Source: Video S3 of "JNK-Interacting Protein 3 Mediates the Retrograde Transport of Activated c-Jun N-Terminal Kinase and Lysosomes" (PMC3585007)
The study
The authors film fluorescently tagged cargos inside single sensory axons of the posterior lateral line nerve in intact, living zebrafish embryos and larvae, and ask whether JNK-interacting protein 3 (Jip3) plays a part in axonal transport. The jip3nl7 mutant carries a premature stop codon in Jip3 and is probably a null.

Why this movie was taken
It is the mutant half of a pair, with a wildtype larva in the companion movie. A single lateral line axon of a jip3nl7 mutant at 5 days post-fertilization expresses ssNPY-mCherry, a marker of Golgi-derived vesicles (white on black), from a neuronal promoter. It is one confocal panel of a larva mounted in agarose with tricaine. The printed clock is in seconds, 0 to 60.879, about 0.2 s per frame. Scale bar 10 µm. The pink arrow was added by the authors to point out a particle. The companion wildtype movie has head left and dorsal up; orientation is not stated for this one, but is probably the same, making left to right anterograde (away from the cell body).

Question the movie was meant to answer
Do ssNPY-mCherry particles move along the axon in the mutant, in which directions, and how often?

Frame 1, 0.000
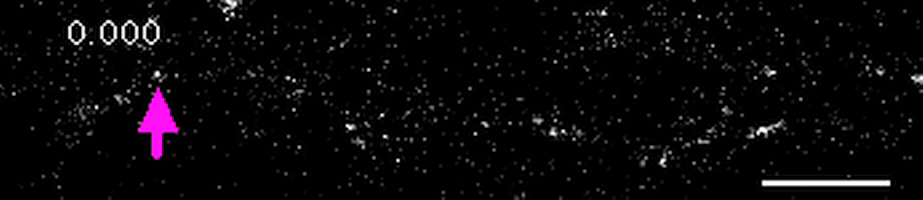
The axon filmed here belongs to a sensory neuron of the posterior lateral line. Its cell body sits in a ganglion behind the ear, and its long process runs down the trunk to carry signals from neuromast hair cells. The axon makes little of its own membrane and secretory cargo, so vesicles budded from the Golgi in the cell body must be hauled along microtubules. In axons generally, these microtubules point plus-end outward, so kinesins carry cargo away from the soma and dynein brings it back. From other work, Jip3 can bind kinesin-1, JNK and components of the dynein machinery, so it could link motors to cargo or regulate them. This mutant probably lacks Jip3 altogether, and the test is whether vesicles marked by ssNPY-mCherry still travel, and in which directions.

At time zero the roughly 70 µm of axon in view holds sparse, dim puncta and a few brighter, elongated clusters strung along an undulating path, so labelled cargo has reached this stretch of the mutant axon. The authors' marked particle is a small compact spot, probably toward the cell-body end. Many isolated specks are likely detector noise, so only persistence across frames will identify vesicles. A single frame cannot separate moving from parked cargo.

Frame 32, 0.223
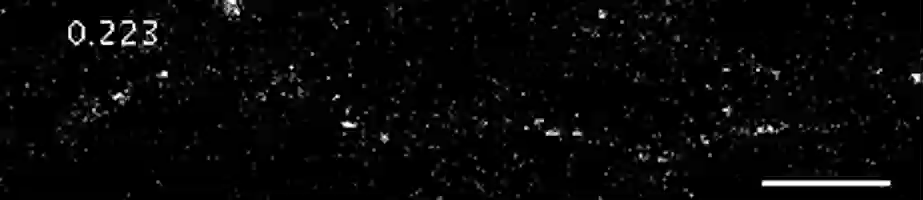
The marked vesicle may already be travelling in this mutant axon. Its spot lies about 0.5 µm farther along, probably away from the cell body, while the brighter cluster just behind it stays in place, which argues against the whole larva drifting. Half a micrometre in 0.22 s would be roughly 2 µm/s, a speed within reach of kinesin-driven transport in living axons and far too directed and fast for a vesicle diffusing in crowded axoplasm, if the motion continues. One step barely larger than the spot itself is weak evidence, though, and noise could shift its apparent centre.

The larger clusters elsewhere along the axon hold their positions and change mainly in shape and brightness, so they are probably paused or accumulated cargo, although a fifth of a second is too short to call them immobile. Most isolated specks do not recur, supporting the earlier reading that they are detector noise.

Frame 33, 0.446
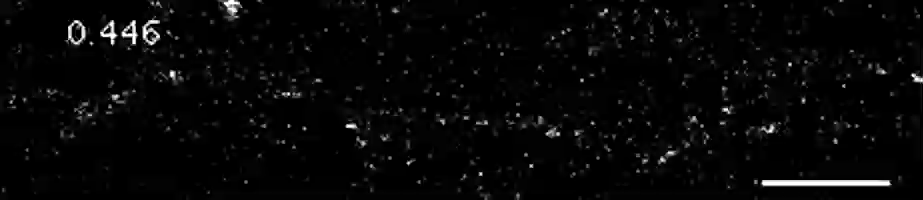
The marked vesicle takes a second step in the same direction, probably away from the cell body, which strengthens the case that a motor is carrying it. Its spot lies roughly 0.6 µm farther along, so the two steps together cover a little over 1 µm in 0.45 s, about 2.5 µm/s. That is within the fast range reported for vesicles in living axons. Random jitter would be as likely to reverse the spot as to advance it, and the dimming cluster behind it shows no matching forward shift, so movement of the whole larva remains unlikely.

If the orientation is as assumed, the likely motor is a kinesin, and this vesicle can engage it and move without Jip3. One vesicle cannot show whether such runs are as frequent as in wildtype.

The brighter clusters farther along the axon keep their places while flickering in brightness, still consistent with paused cargo.

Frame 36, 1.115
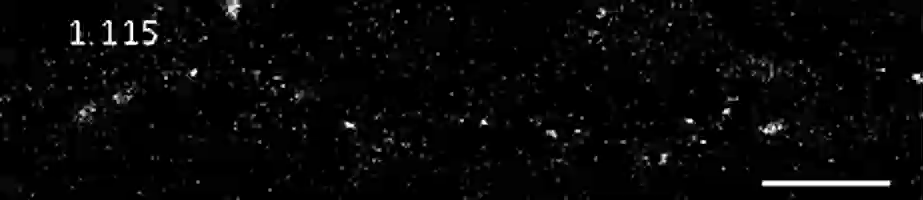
The marked vesicle is now on a sustained, processive run rather than jittering. It advances about 0.5 to 0.6 µm in each 0.22 s step, always the same way along the axon and without a pause or reversal, adding roughly 1.6 µm in 0.67 s. That is about 2.4 µm/s, matching the earlier estimate. If a kinesin with the usual 8 nm step is pulling, this means some 300 steps per second, so motors are probably staying engaged on the microtubule continuously. In other neurons kinesin-3 motors carry neuropeptide vesicles at comparable speeds, making kinesin-3 a plausible carrier, though the movie does not identify the motor.

The clusters behind the vesicle and the bright puncta ahead keep their places, with shifts no larger than their flicker, so the larva is not drifting. Loss of Jip3 therefore leaves this run fast and uninterrupted, while most resolvable cargo sits still for now.

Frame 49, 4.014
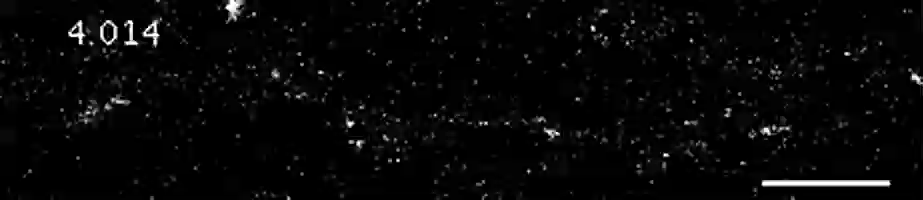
The marked vesicle keeps running through this mutant axon. It covers about 6.4 µm in 2.9 s, roughly 2.2 µm/s, and follows the axon over the crest of its bend with no resolvable stop or reversal. Its whole run so far is about 9 µm. A single kinesin typically detaches after about a micrometre in vitro, although some kinesin-3 dimers run much farther, so several motors probably share this vesicle, one holding on while another rebinds. Progress is nearly even, with a slightly shorter advance over the last half second that is within localisation error and not a clear slowdown. So neither starting nor sustaining a run of this length strictly requires Jip3, assuming the allele is null.

The two clusters nearest the cell body, and the brighter ones ahead of the vesicle, still hold their places over four seconds, so they are better supported as paused or parked cargo. Other faint specks along the path cannot be followed as moving vesicles.

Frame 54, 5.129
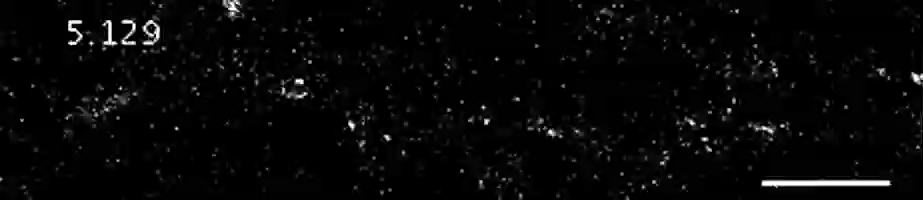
The marked vesicle is still being carried the same way, probably outward, down the far side of the axon's bend, but a little more slowly. It advances about 2 µm in 1.1 s, roughly 1.8 µm/s against 2.2 before, in uneven steps of about 0.3 to 0.6 µm with no reversal. The total run is now about 11 µm. The lag could mean that fewer motors are engaged or that the axoplasm is more crowded here. Localisation error and a path tilting out of the focal plane could also produce it, so it is not yet a pause.

By the end the vesicle's spot broadens as it reaches faint labelled material that was already sitting on this stretch. It is probably passing parked cargo, since single vesicles blur together at this resolution. The puncta ahead and the dim cluster toward the cell body hold their places, so this remains the only clear run so far.

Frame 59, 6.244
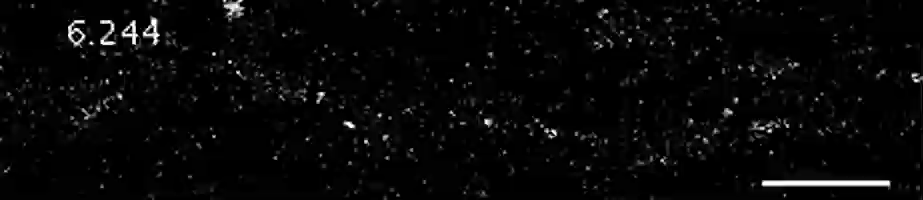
The marked vesicle is still travelling outward, now past the parked cargo on the far side of the bend. It advances about 2 µm in 1.1 s, close to 1.8 µm/s, so the slower pace of the last second persists and has not recovered to the initial 2.2 to 2.5. While it crosses the parked label the two signals blend, and its spot seems to lag and split, but it emerges on the line that its earlier motion predicts. A real stall is therefore unlikely, and the motors probably stayed engaged. The parked cargo keeps its place after the vesicle has gone by, so it neither trapped the vesicle nor was carried off with it. No reversal is visible.

The distal end of the cluster nearest the cell body brightens and fades in place, so nothing has visibly departed from it. The bright punctum about 3 µm ahead of the vesicle also stays put, a little to one side of the vesicle's path, consistent with parked cargo.

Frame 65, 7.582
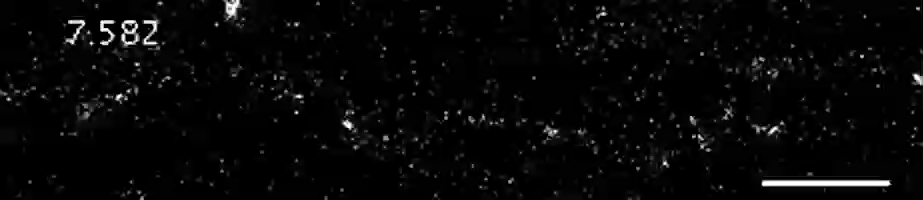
The marked vesicle keeps moving outward while its signal dims. A faint but continuous track covers about 2.6 µm in 1.3 s, near 2 µm/s, without a resolvable stop, so the motors are probably still engaged and the dimming more likely means that the axon tilts slightly out of focus here. By the end the vesicle draws level with the bright parked punctum, which lies about 1 µm to one side of its path and is no brighter than its usual flicker. That gives no sign of docking or fusion; the vesicle appears to be passing it.

Both clusters nearest the cell body stay where they were, and their brightness redistributes without net advance, while the other persistent puncta also hold their places. Most resolvable cargo has therefore remained parked for over seven seconds. A very dim spot may be leaving the bend toward the cell body, but over one second it cannot be told from noise.

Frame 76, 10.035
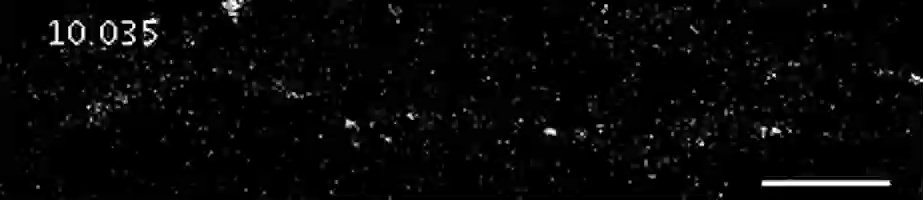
The marked vesicle brightens again and runs on outward past the first parked puncta. From 8.028 s its compact spot forms a steady track, advancing from beside the parked punctum to about 4 µm beyond it by 10.035 s. That is about 4.7 µm in 2.5 s, near 1.9 µm/s, on the line set by its dim passage, so it is almost certainly the same vesicle. The punctum gains no lasting brightness and does not move, which argues against docking or fusion. Stationary cargo to the side of its path does not stop a running vesicle here.

A much fainter spot also appears to move the opposite way, from the bend toward the cell body, at a little over 1 µm/s. It would be dynein-driven if the orientation is as assumed, but it is barely above the noise and needs a longer track.

The clusters nearest the cell body break into grains and re-form in place. Cargo parked this long is probably tethered or lacks engaged motors, but wildtype axons can hold stationary cargo too, so this is not in itself a sign of Jip3 loss.

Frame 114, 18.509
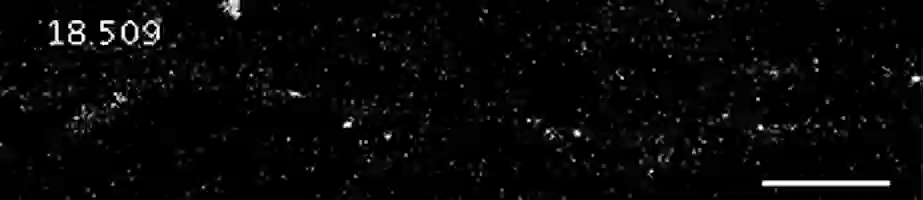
The marked vesicle continues its outward run, interrupted by a pause. It travels at about 1.5 µm/s until about 12.3 s, then halts for 1.4 s at a place where no lasting cargo is visible, and resumes at about 2.3 µm/s. A full stop followed by a faster run suggests that its motors let go or were briefly held, then re-engaged. It meets the parked mid-axon punctum at about 16.9 s, stays with it for some 0.7 s, and leaves at about 2 µm/s, lying about 2 µm beyond by 18.509 s. It has now travelled about 34 µm. The punctum brightens while the two overlap and remains, dimmer, at its site, so the vesicle probably passed it, although exchange of one cargo for the other is hard to exclude.

The faint spot moving toward the cell body also persists. It covers about 14 µm from the bend by 17 s, near 1.3 µm/s, making it a probable dynein-driven run, if the orientation is as assumed. Some fast retrograde movement therefore seems possible without Jip3.

The clusters nearest the cell body stay parked.

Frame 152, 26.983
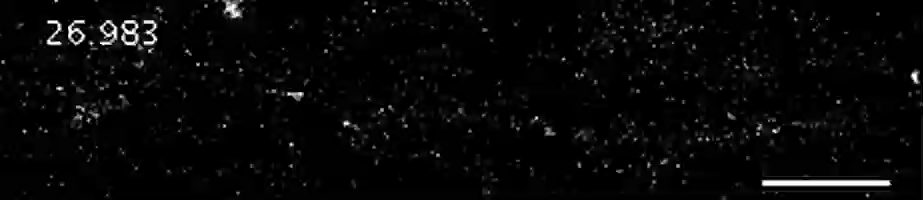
The marked vesicle runs on outward beyond the parked mid-axon cargo, at about 2.2 µm/s, until about 20.8 s, when it fades some 4.5 µm beyond its position at 18.509 s. It has by then covered about 38 µm in 21 s with one clear pause. It may have left the focal plane where the axon dips, so its disappearance does not show that it stopped.

The mid-axon punctum is still at its site through 26.983 s, within about 0.4 µm. This favours the traveller having passed it over the parked cargo having been mobilised. A running vesicle can apparently get by stationary cargo in this mutant axon, perhaps on another microtubule.

A second faint vesicle probably moves toward the cell body, from just beyond the first parked puncta to near the bend, about 5 µm between 19 and 22.5 s, or near 1.4 µm/s. It then slows close to the cargo parked on the bend. It is dim and partly overlaps static label, so confidence is moderate at best. The clusters nearest the cell body keep their places.

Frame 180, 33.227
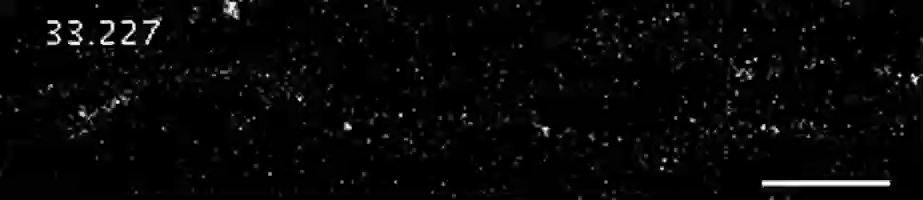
The mutant axon's brighter cargo stays parked. The first parked puncta, the mid-axon punctum and the faint one farther out fade and reappear at the same sites, within about 0.3 µm. A vesicle diffusing at even 0.01 µm²/s (an assumed value for crowded axoplasm) would typically wander about 0.8 µm over the 33 s filmed so far. These vesicles are therefore probably tethered, perhaps to microtubules or actin, rather than simply lacking motors, which sharpens the earlier reading.

Another faint spot moves from the bend toward the cell body from about 30 s, covering some 5 µm by the end at about 1.4 µm/s. It could be the vesicle that slowed near the bend, set moving again, which would be a pause-and-resume run on dynein. It is close to the noise, so it is probable, not certain.

The clusters nearest the cell body look more like one continuous streak at the end, but their grains rearrange this way repeatedly without net advance, so this is not a departure. The outward traveller does not reappear. One bright outward run and faint backward ones in half a minute show that transport is possible without Jip3, but whether that rate is low needs the wildtype comparison.

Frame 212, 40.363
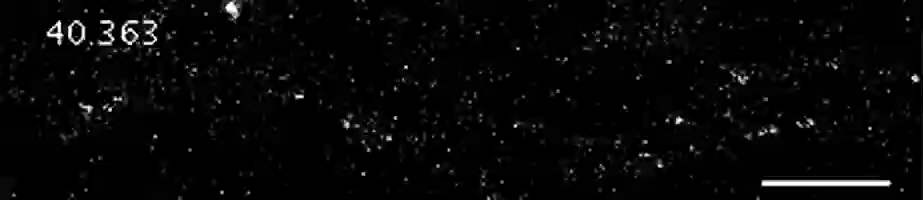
The parked mid-axon cargo has probably begun to creep back toward the cell body, assuming the orientation is as thought. It holds its site to within a few tenths of a micrometre until about 34.5 s, then moves steadily back, lying about 1.7 µm behind that site by 39.248 s and about 2.3 µm by 40.363 s. That is roughly 0.4 µm/s, well below the outward run. The neighbouring parked punctum and the one on the bend hold still, so the larva is not drifting.

Slow, one-way movement could mean dynein pulling against a tether or opposing kinesins. A small punctum beside the outer axon also slips back about 1 µm between about 33 and 35 s and then stops. A brief local shift of the tissue could therefore have contributed at the start, but it would not carry the mid-axon cargo on alone for another five seconds. The creep weakens the previous note's claim that this punctum is firmly tethered.

The faint spot moving back from the bend can be followed to about 36 s, another 3 µm or so toward the cell body, before it is lost. The clusters nearest the cell body flicker in place.

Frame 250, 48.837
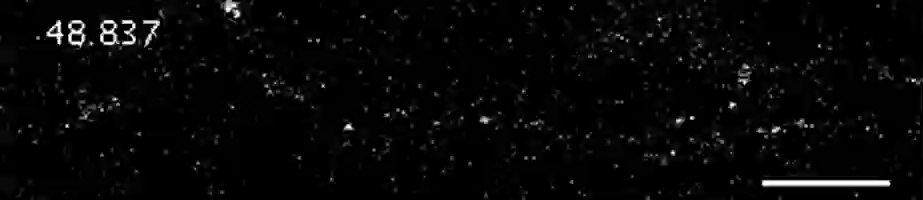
The mid-axon cargo keeps creeping back toward the cell body, if the orientation is as assumed, making this the movie's best-supported backward movement. Its spot forms one continuous track, moving about 2.3 µm in 8.5 s, a little under 0.3 µm/s. That is somewhat slower than at the start and brings the total to about 4.6 µm. One-way progress over about 14 s makes a random excursion unlikely. Dynein is therefore probably pulling, so some backward transport seems possible without Jip3. Dynein-driven vesicles in axons often exceed 1 µm/s, so this cargo may be held back by opposing kinesins, drag or transient tethers, or it could sit on a larger, slower organelle.

A dimmer cargo creeps the other way. It appears on the axon beside the first parked puncta at about 42 s and moves outward some 2.5 µm by the end, near 0.4 µm/s. Two cargoes moving in opposite directions at similar slow speeds cannot both be explained by the axon sliding as a whole, and suggest motors working against resistance in each direction.

The bright parked punctum next to it stays put. The clusters nearest the cell body only flicker, and no fast run is resolved.

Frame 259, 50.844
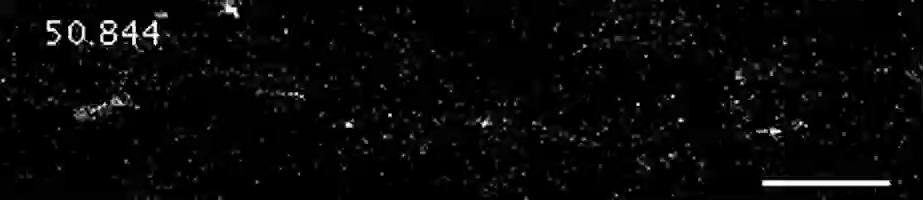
A second vesicle starts a fast outward run in the outer part of the field. Its small spot becomes visible at about 48.8 s and advances about 4.3 µm in 2 s, near 2 µm/s, in line with kinesin-driven transport. Its path lies about 2 µm to one side of the line of parked puncta, so it probably travels in a neighbouring labelled process. Fast outward movement without Jip3 is therefore not limited to the marked vesicle.

The mid-axon cargo has almost stopped its creep back toward the cell body. At its earlier pace of about 0.3 µm/s it should have moved another 0.6 µm in these 2 s. Instead it stays within about 0.2 µm, while the next parked punctum toward the cell body is equally still. It slowed gradually before this halt, which could mean a tether drawing taut or kinesins coming to balance its dynein. Pauses are common in normal axons, so this need not reflect missing Jip3. The cargo that crept outward has also come to rest.

The cluster nearest the cell body breaks into grains and then brightens into a fuller streak within its original bounds, with nothing seen leaving.

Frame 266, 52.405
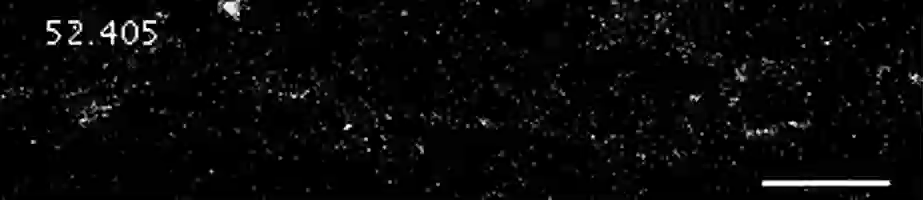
The second vesicle continues outward, with one short hesitation. Its spot holds its position from about 50.8 to 51.3 s, then advances about 1.7 µm in 1.1 s, near 1.5 µm/s. A stop of under half a second followed by renewed movement at kinesin-like speed would fit motors letting go and rebinding. Its path still lies about 2 µm to one side of the line of parked puncta. Its spot recurs along one line through nearly every frame, so noise is an unlikely explanation.

The mid-axon cargo remains nearly still. Its spot stays within about 0.2 µm throughout and dims at the end, so the halt has now lasted about 3.5 s, during which the earlier creep would have carried it roughly 1 µm. Such a long hold after a steady backward pull makes a tether or a balanced contest between dynein and kinesins more likely than a brief motor slip.

The cluster nearest the cell body breaks up, brightens and fades in place, with no visible departure.

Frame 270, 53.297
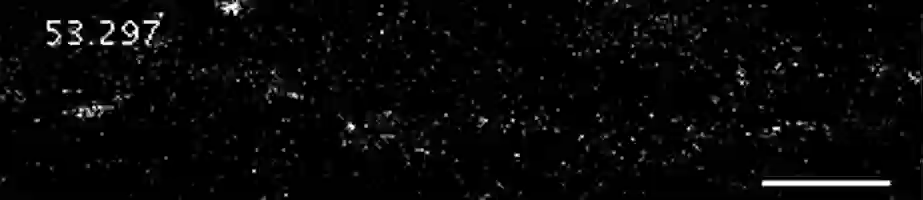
The second vesicle is still running outward. Its small spot advances about 1.1 µm from 52.405 to 53.074 s and takes a further step of about 0.6 µm by 53.297 s, averaging about 1.8 to 2 µm/s. That is close to its pace before the hesitation, so its motors seem to have re-engaged fully, in line with kinesin-driven transport. Its track stays to one side of the line of parked puncta, which keeps a neighbouring labelled process the likely route.

The mid-axon cargo stays within about 0.1 µm, extending its halt to about 4.4 s and favouring a tether or balanced motors. The cluster nearest the cell body only rearranges its grains, and no retrograde run is resolved in this second.

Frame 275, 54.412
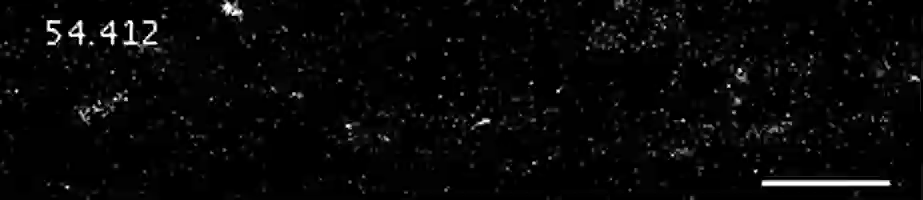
The second vesicle keeps moving outward and reaches a parked punctum on its own path. Its spot shifts about 1.7 µm in 1.1 s, near 1.5 µm/s, with larger steps first and last and little between. The unevenness falls where it meets the punctum, at about 54 s, so overlap of the two spots could hide part of the movement, although a brief hesitation while motors rebind would also fit. By 54.412 s it lies at or just beyond the punctum, which keeps its place. As with the marked vesicle and the mid-axon cargo, stationary cargo does not seem to block a running vesicle for long.

The mid-axon cargo keeps its site while brightening and elongating, bringing its halt to about 5.5 s and further supporting a tether or balanced motors. The cluster nearest the cell body spreads and breaks into grains without any vesicle seen leaving. No new retrograde run is resolved.

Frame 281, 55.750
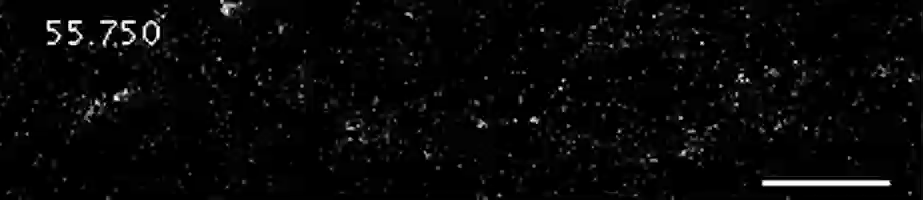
The second vesicle clears the parked punctum and runs about 1.6 µm farther outward by 55.3 s, at close to 2 µm/s. Its whole track is then about 11 µm long, averaging 1.7 µm/s, which makes it a clear second outward run. It is lost as the focal plane shifts.

The shift begins at about 55.2 s: cargo along the main axon dims together, the static bright body at the edge dims too, and other spots sharpen in several places at once with no sideways movement. Muscle or heart movement could lift the trunk slightly despite the anaesthetic. The compact spot that recurs from 55.304 s about 4 µm beyond the mid-axon cargo appears in step with these changes, so it probably lies at another depth and had been there unseen; it is not a newly arrived vesicle.

The mid-axon cargo is still held where its backward creep stopped, within about 0.2 µm, stretching the halt to nearly 7 s. The cluster nearest the cell body resolves into two parts, with the distal one brightening, probably because the two lie at different depths. Nothing visibly departs.

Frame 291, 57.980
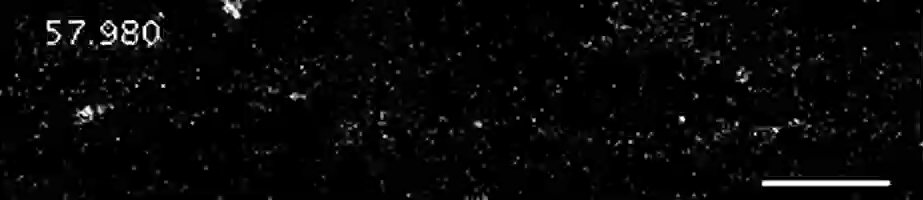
The larva moves briefly out of the filmed plane and back, and most apparent changes in this interval follow from that. Until about 57.3 s the cargo along the main axon stays dim, while spots on the outer processes and one about 4 µm beyond the mid-axon cargo are sharp; all of them then fade together as the familiar pattern returns. These are parked cargoes at different depths and not arrivals or departures.

The same movement explains the cluster nearest the cell body. Its distal part is bright through 57.311 s while its proximal part is almost dark, and the two swap as focus returns, leaving a small spot nearer the cell body by 57.980 s. This would look like a step toward the soma at several micrometres per second, but it coincides with the refocusing, so no retrograde departure can be claimed. It does show that the cluster holds at least two cargoes at different depths.

The mid-axon cargo is dimmer while out of focus and reappears only about 0.3 µm nearer the cell body, so its near-halt now spans about 9 s.

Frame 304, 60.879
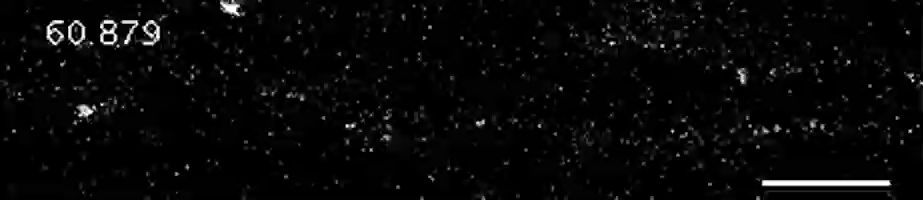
The movie ends with this mutant axon's visible cargo parked or nearly so. The mid-axon cargo has not quite stopped: since its faster creep ended about 12 s ago it has slipped about 0.6 µm farther back, near 0.05 µm/s, which further favours a tether or nearly balanced motors. The cargo on the bend and the one that had crept outward also recur in place.

The cluster nearest the cell body is bright again, with its dimmer distal part lingering about 1 µm away instead of continuing toward the soma. It keeps its original bounds, so nothing has left it.

Over the minute, this field shows two clear fast outward runs, one of them probably in a neighbouring process, one slow outward creep, one slow backward creep, and two or three faint stretches of faster backward movement. Golgi-derived vesicles can therefore leave for the periphery at kinesin-like speeds without Jip3, assuming the allele is null and the orientation is as thought, and some backward transport probably remains. One noisy field cannot show whether either is less frequent than normal.

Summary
A lateral line sensory neuron makes its secretory vesicles in the cell body and relies on motors to haul them along axonal microtubules. In this mutant axon, which probably lacks Jip3, ssNPY-mCherry vesicles still moved, although most visible cargo stayed parked. The marked vesicle ran outward, if the head is to the left, for about 38 µm in 21 s at 1.5 to 2.5 µm/s. It paused once (12.3 to 13.7 s), passed parked cargo on the bend and in mid-axon, and faded at about 20.8 s. A second vesicle, probably in a neighbouring process, ran outward about 11 µm from 48.8 to 55.3 s at 1.7 µm/s. Fainter vesicles probably moved toward the cell body at about 1.3 µm/s (6 to 17 s, 19 to 22.5 s and 30 to 36 s). From about 34.5 to 49 s the mid-axon cargo crept back about 4.6 µm, then almost stopped, while a dimmer cargo crept outward 2.5 µm (42 to 49 s). The specimen left focus briefly from 55.2 to 57.3 s.

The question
Particles do move without Jip3, if the allele is null (it is called null in PMC6718271). Outward movement is clear, in two fast runs. Backward movement is clear as one slow creep and probable as two or three faint fast stretches, perhaps from only two vesicles. Directions are anterograde and retrograde only if the orientation matches the wildtype movie. On frequency, past a single point on the main axon there was one bright outward run and one or two faint backward ones per minute. The companion wildtype movie is far busier, with at least about five runs each way past one point, but it holds three axons and brighter cargo. Per axon the difference is too small to call from one pair of movies. In fly motor axons, disrupting Syd, the Jip3/4 relative, mainly cuts retrograde neuropeptide vesicle flux and leaves more vesicles immobile (PMC12772503), so the many parked and few faint backward vesicles here would fit, without proving, a similar loss.

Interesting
1. The mid-axon cargo came to rest (about 50 s onward) where another spot had been until about 6.5 s. It arrived there by one continuous track, so it is not that earlier spot reappearing. The site may favour retention. Confidence is low. Co-imaging mitochondria or microtubule ends would test for a local anchor.

2. The marked vesicle stayed about 0.7 s with the parked mid-axon cargo (16.9 to 17.7 s) and then ran on, leaving cargo behind. Vesicles may switch microtubules to get by, or exchange places. Confidence is high that a vesicle left and cargo remained, and low for the mechanism. Two-colour imaging with labelled microtubules could test this.

3. Two cargoes crept at 0.3 to 0.4 µm/s in opposite directions (34.5 to 49 s backward, 42 to 49 s outward), far slower than the fast runs. They could be vesicles held in a motor tug-of-war or riding a slower organelle. Confidence is moderate. Imaging ssNPY with a mitochondrial or lysosomal marker in both genotypes would separate these.

